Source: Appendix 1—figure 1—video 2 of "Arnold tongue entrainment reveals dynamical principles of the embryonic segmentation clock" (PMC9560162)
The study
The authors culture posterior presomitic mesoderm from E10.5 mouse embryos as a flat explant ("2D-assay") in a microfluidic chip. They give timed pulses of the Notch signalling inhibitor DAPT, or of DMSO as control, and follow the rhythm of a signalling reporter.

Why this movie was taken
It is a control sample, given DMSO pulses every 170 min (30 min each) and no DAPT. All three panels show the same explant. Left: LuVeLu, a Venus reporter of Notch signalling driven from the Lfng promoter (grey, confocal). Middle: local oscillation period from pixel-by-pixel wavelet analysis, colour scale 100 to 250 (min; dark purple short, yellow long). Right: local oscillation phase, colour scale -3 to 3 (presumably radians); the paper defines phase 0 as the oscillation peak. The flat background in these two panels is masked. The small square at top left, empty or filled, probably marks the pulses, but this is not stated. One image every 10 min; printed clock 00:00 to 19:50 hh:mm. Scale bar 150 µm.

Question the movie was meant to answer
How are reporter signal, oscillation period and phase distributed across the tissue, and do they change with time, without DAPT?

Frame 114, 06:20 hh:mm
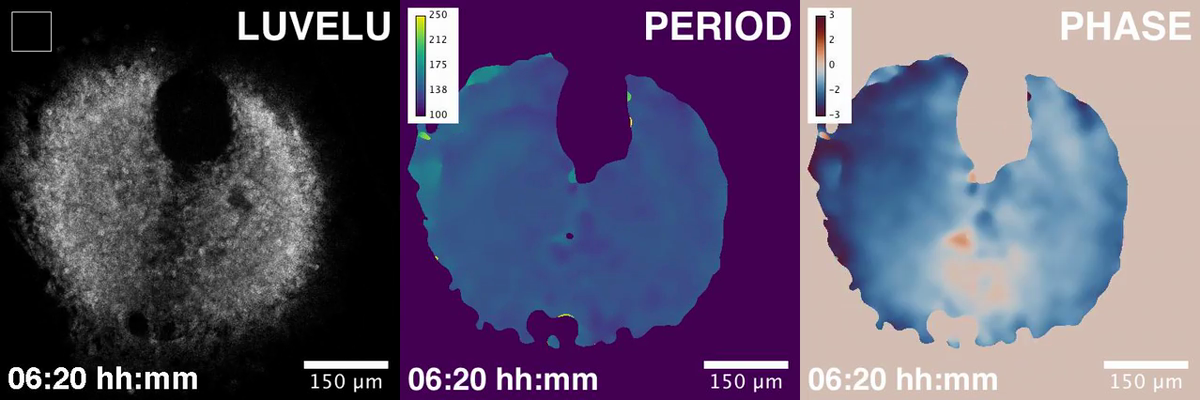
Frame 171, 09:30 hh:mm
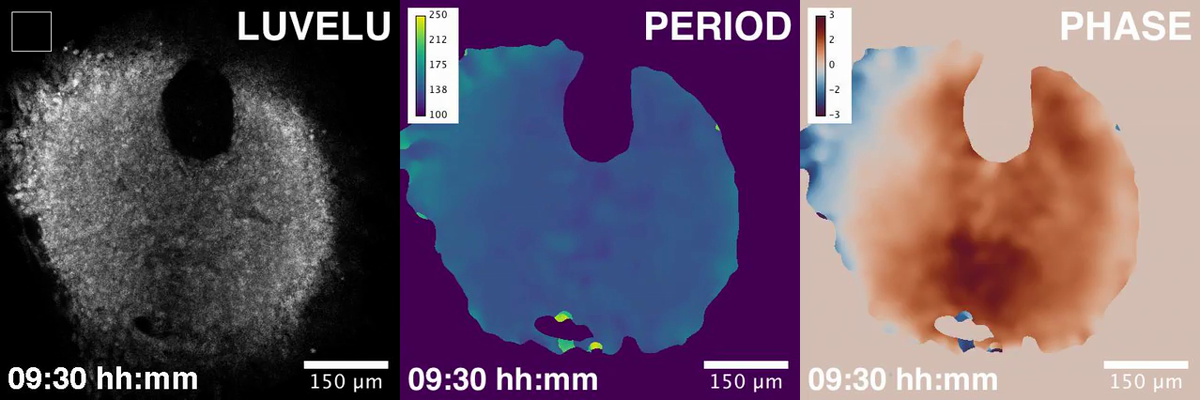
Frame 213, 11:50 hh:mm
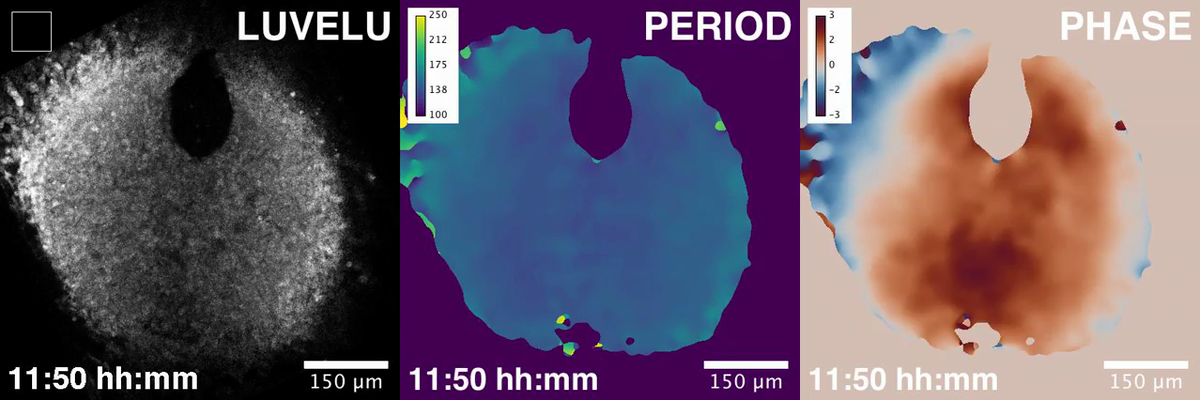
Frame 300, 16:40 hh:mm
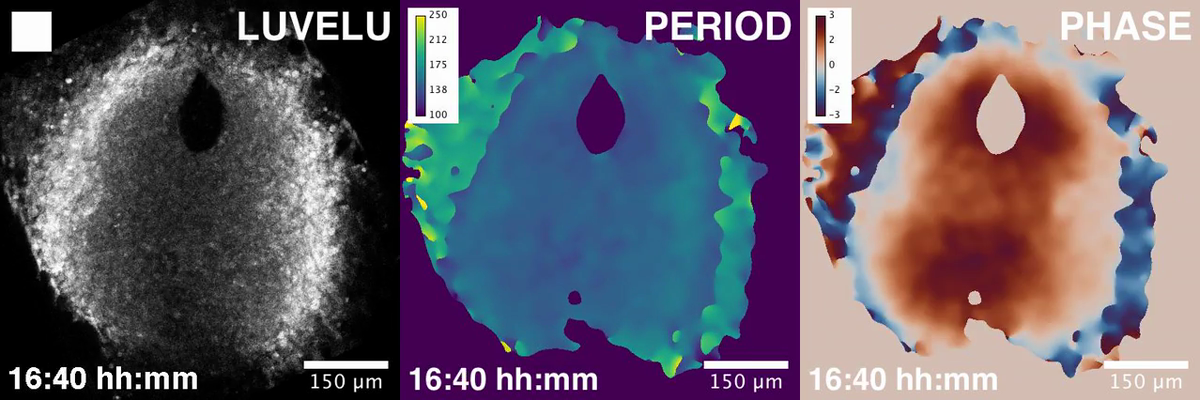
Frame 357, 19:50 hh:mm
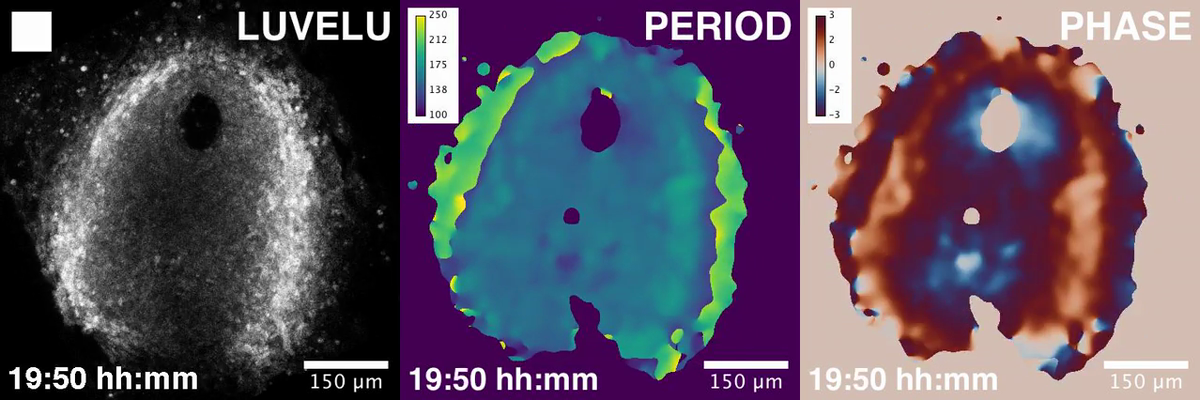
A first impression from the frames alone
A second early zone forms around the cleft remnant and takes over the lead from the first. Seen: up to about 09:30 only cells opposite the cleft clearly lead. By 11:20-11:50 cells flanking the cleft also peak early but slightly later. At 15:50-16:20 the two zones are nearly matched. By 18:00-19:50 most cells around the cleft are ahead (near -2 to -1.5 rad at 19:50, against about ±3 for most of the other zone). The wave source therefore changes place during culture. Inference: either the original zone loses its posterior state and slows first, or the sharply bounded cleft structure (possibly non-PSM tissue such as tailgut, neural tissue or notochord; unidentified here) sustains fast cycling next to it. A genuine handover between two wave sources in one coupled tissue would be informative about what sets the pacemaker. The last cycle is less certain because wavelets lose accuracy at the end.

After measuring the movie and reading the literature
A second early zone nearly catches up
In one cultured piece of mouse tail, cells beside a dark dorsal cleft start about 20 minutes behind the first-peaking cells on the opposite side and close most of that gap over seven hours, but as a group they are never shown to move ahead.

Tests that failed or are missing come first. The raw peak test, named by the first reader as the refuting one, came out against a takeover: the original zone is first in 6 of 6 peaks and 6 of 6 troughs. Cells were not tracked, no marker stain exists, and the cleft-following measurement was made in one explant only.

Mouse presomitic mesoderm cultured flat sends out waves of Notch reporter activity from cells that peak first. In this DMSO control a second early zone does appear, beside the dark cleft opposite the original one. Fitting phase directly to the reporter, tissue 6-16 px from the sides and ventral edge of the cleft lagged by 22 min at 490 min, 15 at 700, 8 at 840 and 4 at 910. From 910 min it is clearly ahead of the tissue between the zones. A uniform-phase control with the real brightness trends and cleft motion gave at most 1.7 min of false offset, and fit settings hardly mattered.

The catch-up is partial. Slightly further from the edge the lag remains 8 min at 1050 min, fixed boxes drift apart again after about 900 min, and the dorsal rim lags strongly. About a third of the gain is shared by the middle tissue. In the last frame 23% of the annulus is ahead; only its inner rim passes half. One ventral-right sector does lead late, and wavelet phase continues to close where raw fits plateau. A tie is possible; a lead by the zone as a whole is not shown.

The cause is open. The original zone keeps about 139 min between peaks, so it does not slow suddenly. The drift would suggest faster cycling near the cleft, but decoded local periods differ by only 0-3 min, and new cells may enter as the cleft closes. The cleft is dorsal; its tissue identity is inference.

With fixed boxes in three other explants, a gradual dorsal gain is clean in one (video 4, where dorsal already leads), abrupt and poorly coherent in one (video 5), and within error in one (video 3). None shows a clean switch.

The paper reports a period gradient and phase waves and treats the centre as posterior; passages and figures I opened do not discuss two centres. The nearest work describes one wave origin in intact 2D cultures and several foci in re-aggregates. What remains is a modest single-explant variant of that known behaviour. Tracking cells in unprocessed stacks from many control explants would decide it.

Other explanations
1. True handover (about 0.1). For: innermost rim 58% ahead at 19:50, one sector ahead at 1070 min, wavelet lag still closing. Against: opposite zone first in 12 of 12 raw extrema; the arc never leads in any of 10 raw windows. A tie at 910-1050 is not excluded.

2. Edge artefact from cleft shrinkage or smoothing (sigma 8.0) (about 0.1). Against: null at most 1.7 min; the fixed right flank repeats the gain. For: the gain is largest nearest the edge, and the left flank gains less. The null does not model real cell flow.

3. Cell replacement as a contributor (about 0.3). The cleft shrinks from 7002 px at 560 min to 1648 px at 1190 min. Not excluded; needs cell tracking in raw stacks.

4. Ventral zone loses posterior state and slows first (about 0.1 here). Against: steady spacing. For: the tissue between also gains about 6 min on it, so a small ventral shift is possible. In video 3 the ventral signal does become incoherent (0.53 at 1050 min).

5. DMSO pulse effect (about 0.03). Not tested; no unpulsed explant is available.

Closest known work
Nearest: PMC4752819 (Tsiairis and Aulehla 2016; opened at passages). Same: several wave-emitting foci in mouse PSM culture, with a frequency gradient building as the periphery slows. It says the intact 2D culture has a single wave origin and that dependence on pacemaker cells is not evident. Left as new: two early centres in one undissociated explant, the second beside a dorsal cleft.

PMC11165719 (Klepstad and Marcon 2024; opened at passages). Same: circular waves in PSM explants. Differs: theory, posterior end at the centre; no dorsal second zone in the passages read.

PMC11388350 (Nonreciprocal synchronization; opened, one passage returned). Same: 'winner-takes-it-all' by the phase-ahead population. Differs: cells from two embryos, not zones in one explant.

PMC6769302: abstract only, not opened. Lauschke et al. 2013 was not found by search and is unchecked; it could already show such variation.

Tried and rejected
- Wavelet-only reading: checked against raw fits; the two disagree on the late plateau.
- Uniform-phase null for cleft shrinkage: no false lag above 1.7 min.
- Abrupt ventral slowing: peak spacing steady.
- First ring included the dorsal rim, which lags 30-40 min; the raw arc excludes it.
- A smaller ventral core box sits 8-9 min behind the full ventral box before 500 min and slightly ahead from 560, so early lags depend on box choice.
- Video 4 near 300 min: map medians give dorsal +3 and +9 vs ventral +3, box fits +14 and +13; its early lead is uncertain.
- Video 4 at 1050 min has a half-cycle ambiguity and was dropped.
- Masks failed for videos 4 and 5; only their raw LuVeLu was used.
- Each 10 min image is shown three times; 120 unique times used.

